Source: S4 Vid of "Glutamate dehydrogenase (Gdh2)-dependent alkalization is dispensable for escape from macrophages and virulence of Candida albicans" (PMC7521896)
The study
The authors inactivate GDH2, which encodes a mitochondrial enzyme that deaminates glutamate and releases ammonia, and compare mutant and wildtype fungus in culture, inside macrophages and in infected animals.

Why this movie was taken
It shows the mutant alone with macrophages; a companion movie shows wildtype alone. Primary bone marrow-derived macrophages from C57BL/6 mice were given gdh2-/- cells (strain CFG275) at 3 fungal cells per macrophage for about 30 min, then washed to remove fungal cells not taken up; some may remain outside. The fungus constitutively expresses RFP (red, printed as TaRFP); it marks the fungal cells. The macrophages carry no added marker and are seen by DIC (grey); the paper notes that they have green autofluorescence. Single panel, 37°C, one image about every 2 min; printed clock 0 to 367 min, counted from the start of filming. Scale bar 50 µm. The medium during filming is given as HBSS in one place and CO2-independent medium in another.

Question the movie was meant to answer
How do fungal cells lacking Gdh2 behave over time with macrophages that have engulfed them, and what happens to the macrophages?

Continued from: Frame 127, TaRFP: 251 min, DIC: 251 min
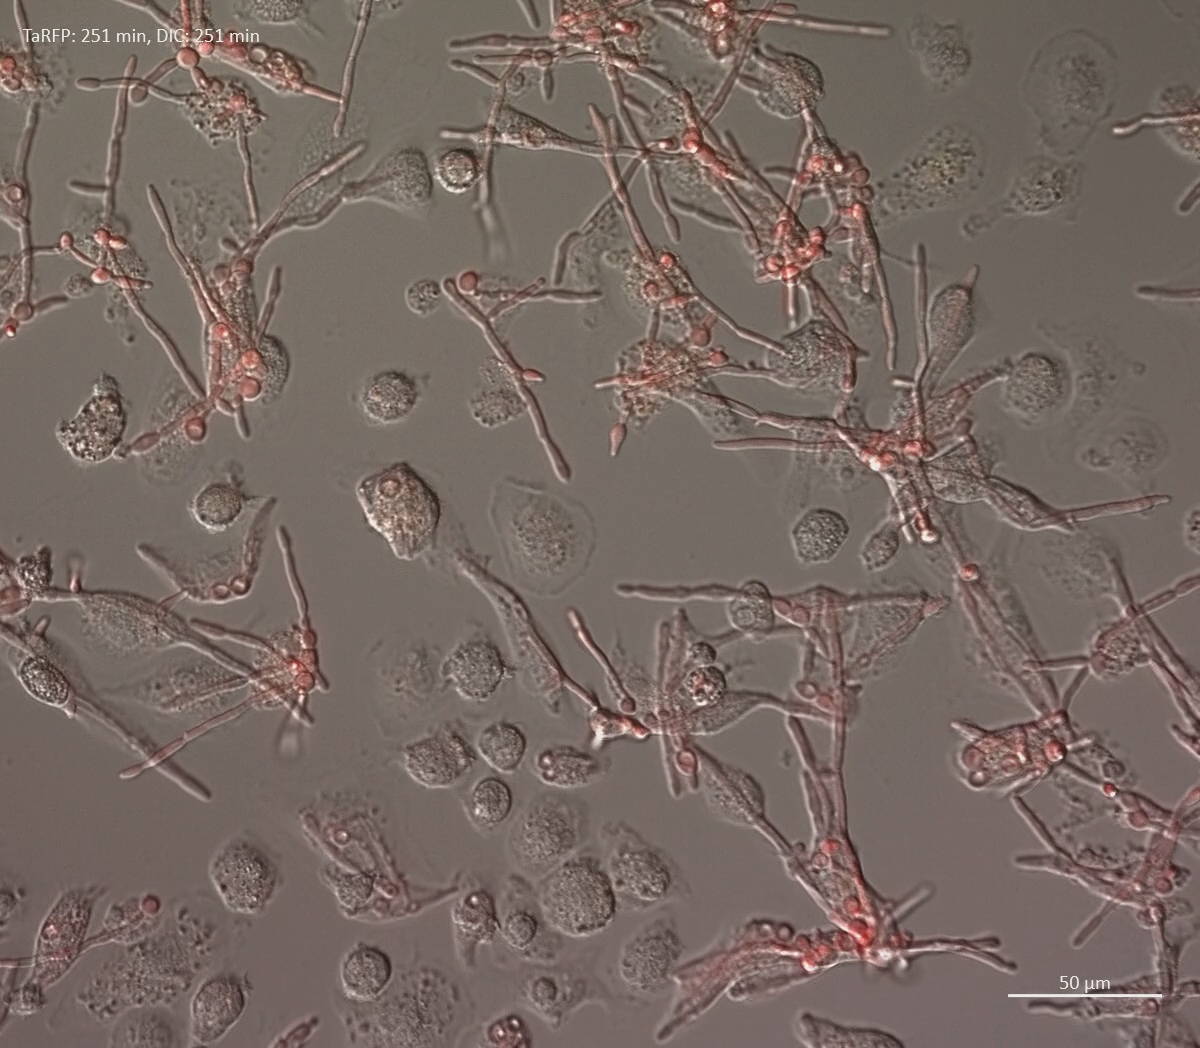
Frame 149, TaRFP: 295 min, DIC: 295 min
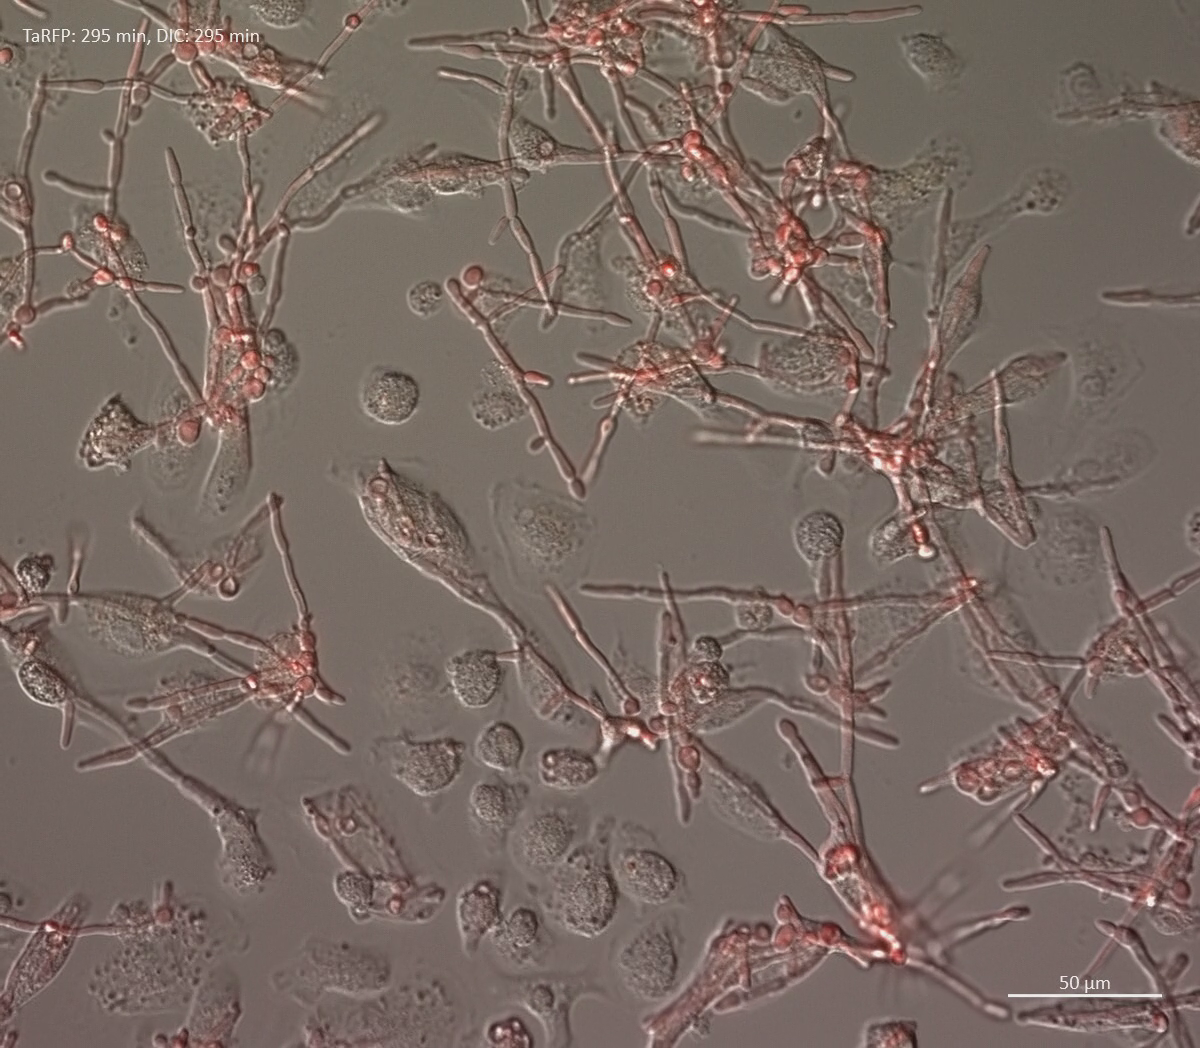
Macrophages are now seizing hyphae within minutes of contact, and one has folded its catch. The long hypha already swinging at 251 min turns on until about 261–263 min, including roughly 35° in one two-minute step, then stays folded at an acute angle where the macrophage spread along it grips it. The folded arm is about 50 µm long, and growth alone would not reorient it that fast. In other work macrophages fold hyphae using actin and myosin II, often at septa, which slows their growth (PMC8053999); breakage is also possible here.

Elsewhere a long gdh2-/- hypha approaches a round macrophage that, between 293 and 295 min, stretches onto its tip. Nearby, another round macrophage vanishes from its place as a drawn-out body appears on the adjacent cluster, probably the same cell. The fungus-filled host that had retracted its points makes contact with a neighbouring hypha by about 257 min and elongates along it, so it is still responsive.

Capture is not halting growth: exposed tips advance roughly 0.25–0.35 µm per minute, and two reach another round macrophage. A small oval host still holds rounded fungi, apparently contained.

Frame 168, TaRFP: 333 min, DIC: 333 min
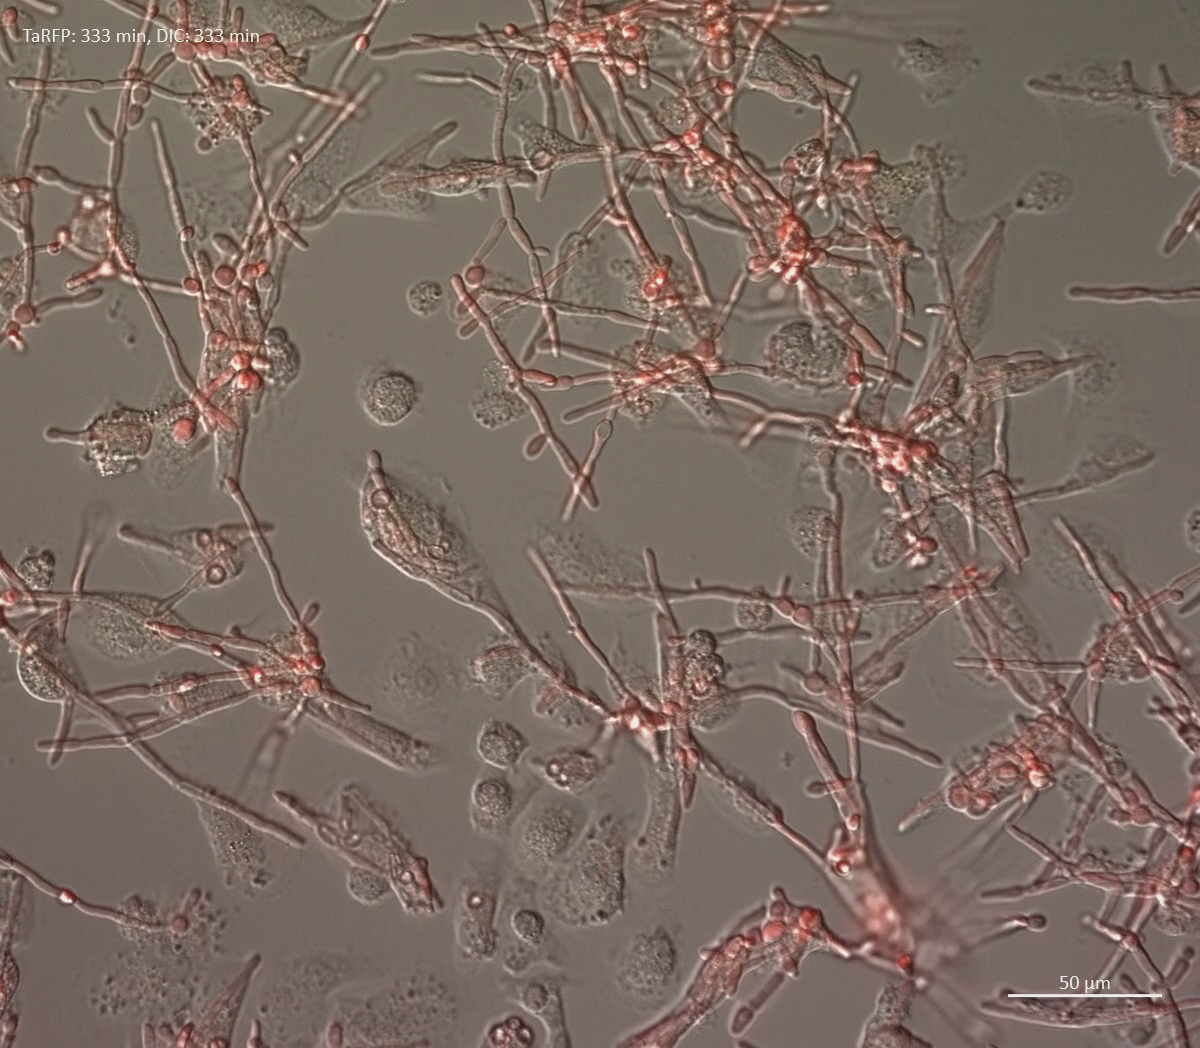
The macrophages keep recruiting onto exposed gdh2-/- hyphae, and the fungi keep growing out of or past their captors. From one group of rounded macrophages, one attaches to the neighbouring cluster by about 311 min and is stretched along its filaments. Another meets a hyphal tip at about 317 min and is drawn into a column by about 327 min. A third wraps a side branch, which then lies across its body. These cells probably sense wall sugars and push actin-rich membrane along the filament.

Capture still fails to stop growth. The long hypha whose tip was seized at about 295 min now emerges beyond that macrophage, now flat and granular; it may be damaged or just spread. Two fungus-laden hosts begin to project hyphae, one of them a compact macrophage whose filament shows by about 321 min and reaches about 10 µm by 333 min. The other, a large club-shaped host, also starts to fray along one side. Free tips still advance near 0.3–0.35 µm per minute, so nutrients are not visibly limiting. The small oval host still holds rounded fungi, but a thin, straight process appears at one end by about 325 min; with no clear TaRFP signal, it could be a host spike or a short germ tube.

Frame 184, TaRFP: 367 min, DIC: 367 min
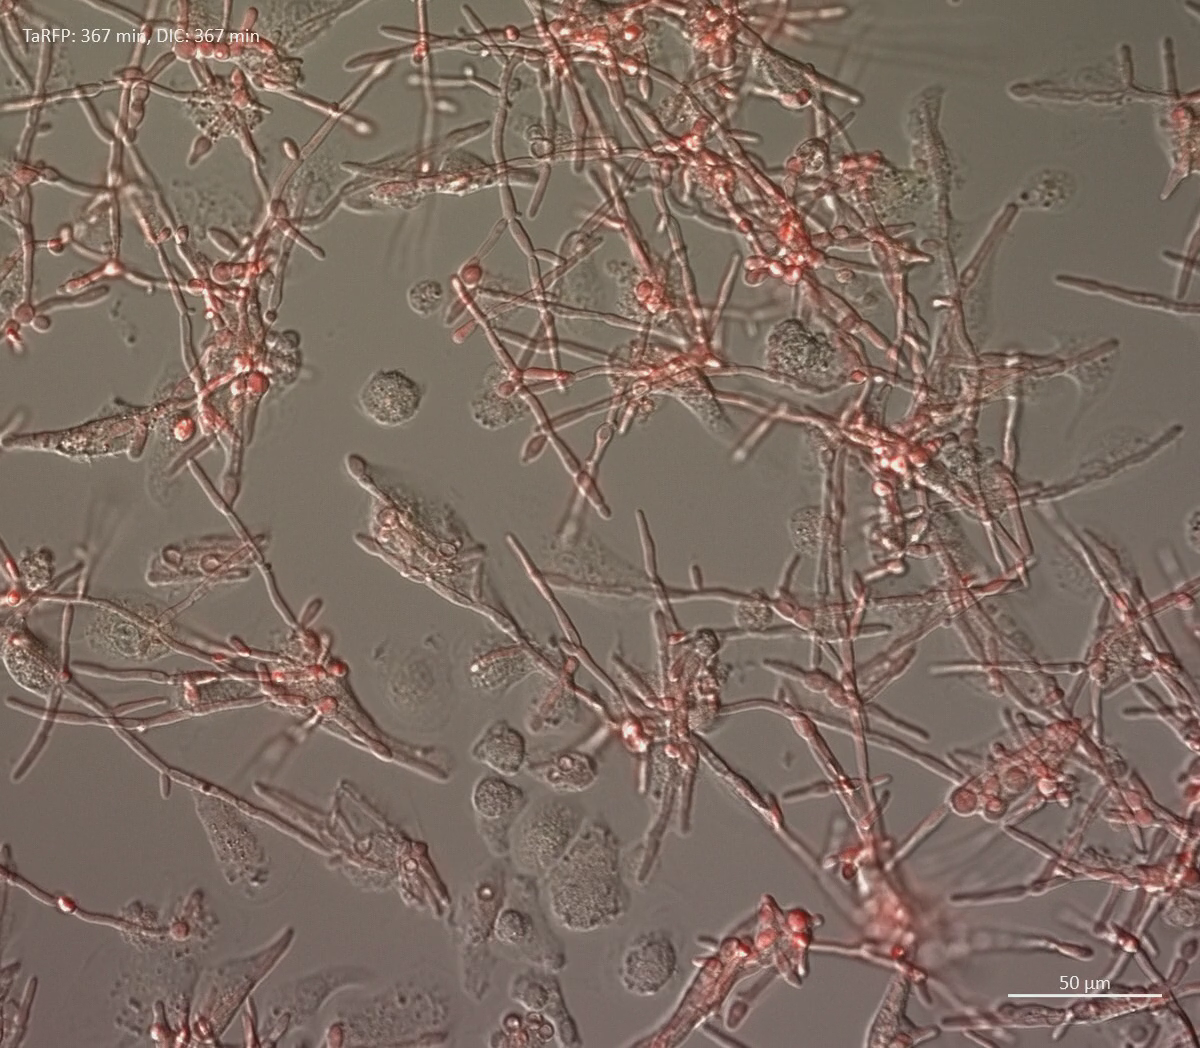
The gdh2-/- hyphae are still growing as the movie ends, and more of the macrophages holding them are failing. The large club-shaped host frays further along its free side, with filament ends splaying from its narrow end from about 341 min and granular material among exposed filaments by 367 min. This is gradual, so it looks more like slow thinning than sudden rupture, and no balloon of membrane is visible. The macrophage drawn into a column also fades gradually as two splayed hyphae emerge from it. Without a death marker, neither host is proven dead.

Other macrophages still respond. The compact one is pulled into a spindle along its hyphae from about 349 min, while a pointed host rounds up into a compact body and its fungi, which had diverged, end up lying side by side inside, probably through actomyosin contraction.

Exposed tips advance about 0.25–0.37 µm per minute, so growth has not slowed. The small oval host still holds its rounded fungi, and its straight process persists. Gdh2 is therefore dispensable here for filamentation and escape, though this movie alone cannot compare the mutant's pace with wildtype.

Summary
Macrophages engulf *C. albicans* yeast and try to contain it; the fungus escapes by switching to hyphae, which lengthen at their tips. At 0 min most gdh2-/- cells were round inside macrophages, with a few probable germ tubes. By 22 min filaments radiated in some hosts, and by 68 min many hosts held hyphae that stretched them or projected beyond their edges. Some packed hosts lagged, releasing filaments only around 92–114 min. Exposed tips then mostly advanced at roughly 0.25–0.4 µm per minute to the end, with no sustained overall slowing.

Some hosts probably lysed early: two put out thin, transparent bubbles at about 44–56 min, and a third cleared abruptly at about 98–102 min. Macrophages kept responding. From about 24 min they seized exposed filaments and spread along them, probably by actin-driven, incomplete phagocytosis; one hauled a fungus about 25 µm out of its dead-looking host by 114 min. By 205 min hyphae linked many macrophages, and from 159 min some captured hyphae emerged beyond their captors. Later hosts thinned gradually instead, as at about 313–367 min. By 367 min a branched hyphal network spread across much of the field.

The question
The movie answers it partly. Engulfed gdh2-/- cells filament (22 and 68 min), grow out of their hosts (92–205 min) and form a network (295–367 min), so Gdh2 is not required for filamentation or outgrowth here. Macrophages are stretched, pulled along hyphae or apparently lysed, while others stay motile and recapture filaments; some persist to 367 min. The ballooning fits the pyroptosis known for this fungus (PMC4072798), but death is unproven without a marker, and DIC cannot separate piercing from membrane-sheathed growth. Some fungi may have started outside. In the companion wildtype movie three isolated tips advance about 0.27–0.4 µm per minute, and similar faint bubbles appear beside hosts, so no gross difference in tip speed shows. With few tips and different fields, small differences in pace or survival remain open, and phagosome acidity is not reported.

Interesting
1. One small oval macrophage holds rounded fungi from start to end, with only a short, straight process appearing by about 325 min. It may restrain them, or they may be dead or very slow. The persistence is clear, the cause unknown. Phagosomal pH and oxidant probes with a fungal viability dye, or lysing the host to test regrowth, could decide.

2. A hypha gripped by a macrophage swings about 105° between 237 and 263 min and stays folded at an acute angle. Actin- and myosin II-driven folding is known and slows hyphal growth (PMC8053999), so it is the likeliest cause here, with moderate confidence; breakage is possible. Myosin II or actin inhibitors, a wall stain and an actin reporter would test it, and later tip growth would show whether folding harms the fungus.

3. The brightest TaRFP falls to about half by 80–120 min, then recovers most of its strength by 367 min, although dim cells kept elongating. Wildtype EGFP in the companion movie also dips, by about a fifth at 64 min, so the dip is probably not specific to the mutant. Part of the recovery is a step at about 130 min when focus sharpens. Phagosomal stress might still lower reporter output, but confidence is low. Fixed-exposure imaging of fungi with and without macrophages, plus a second reporter, would test this.

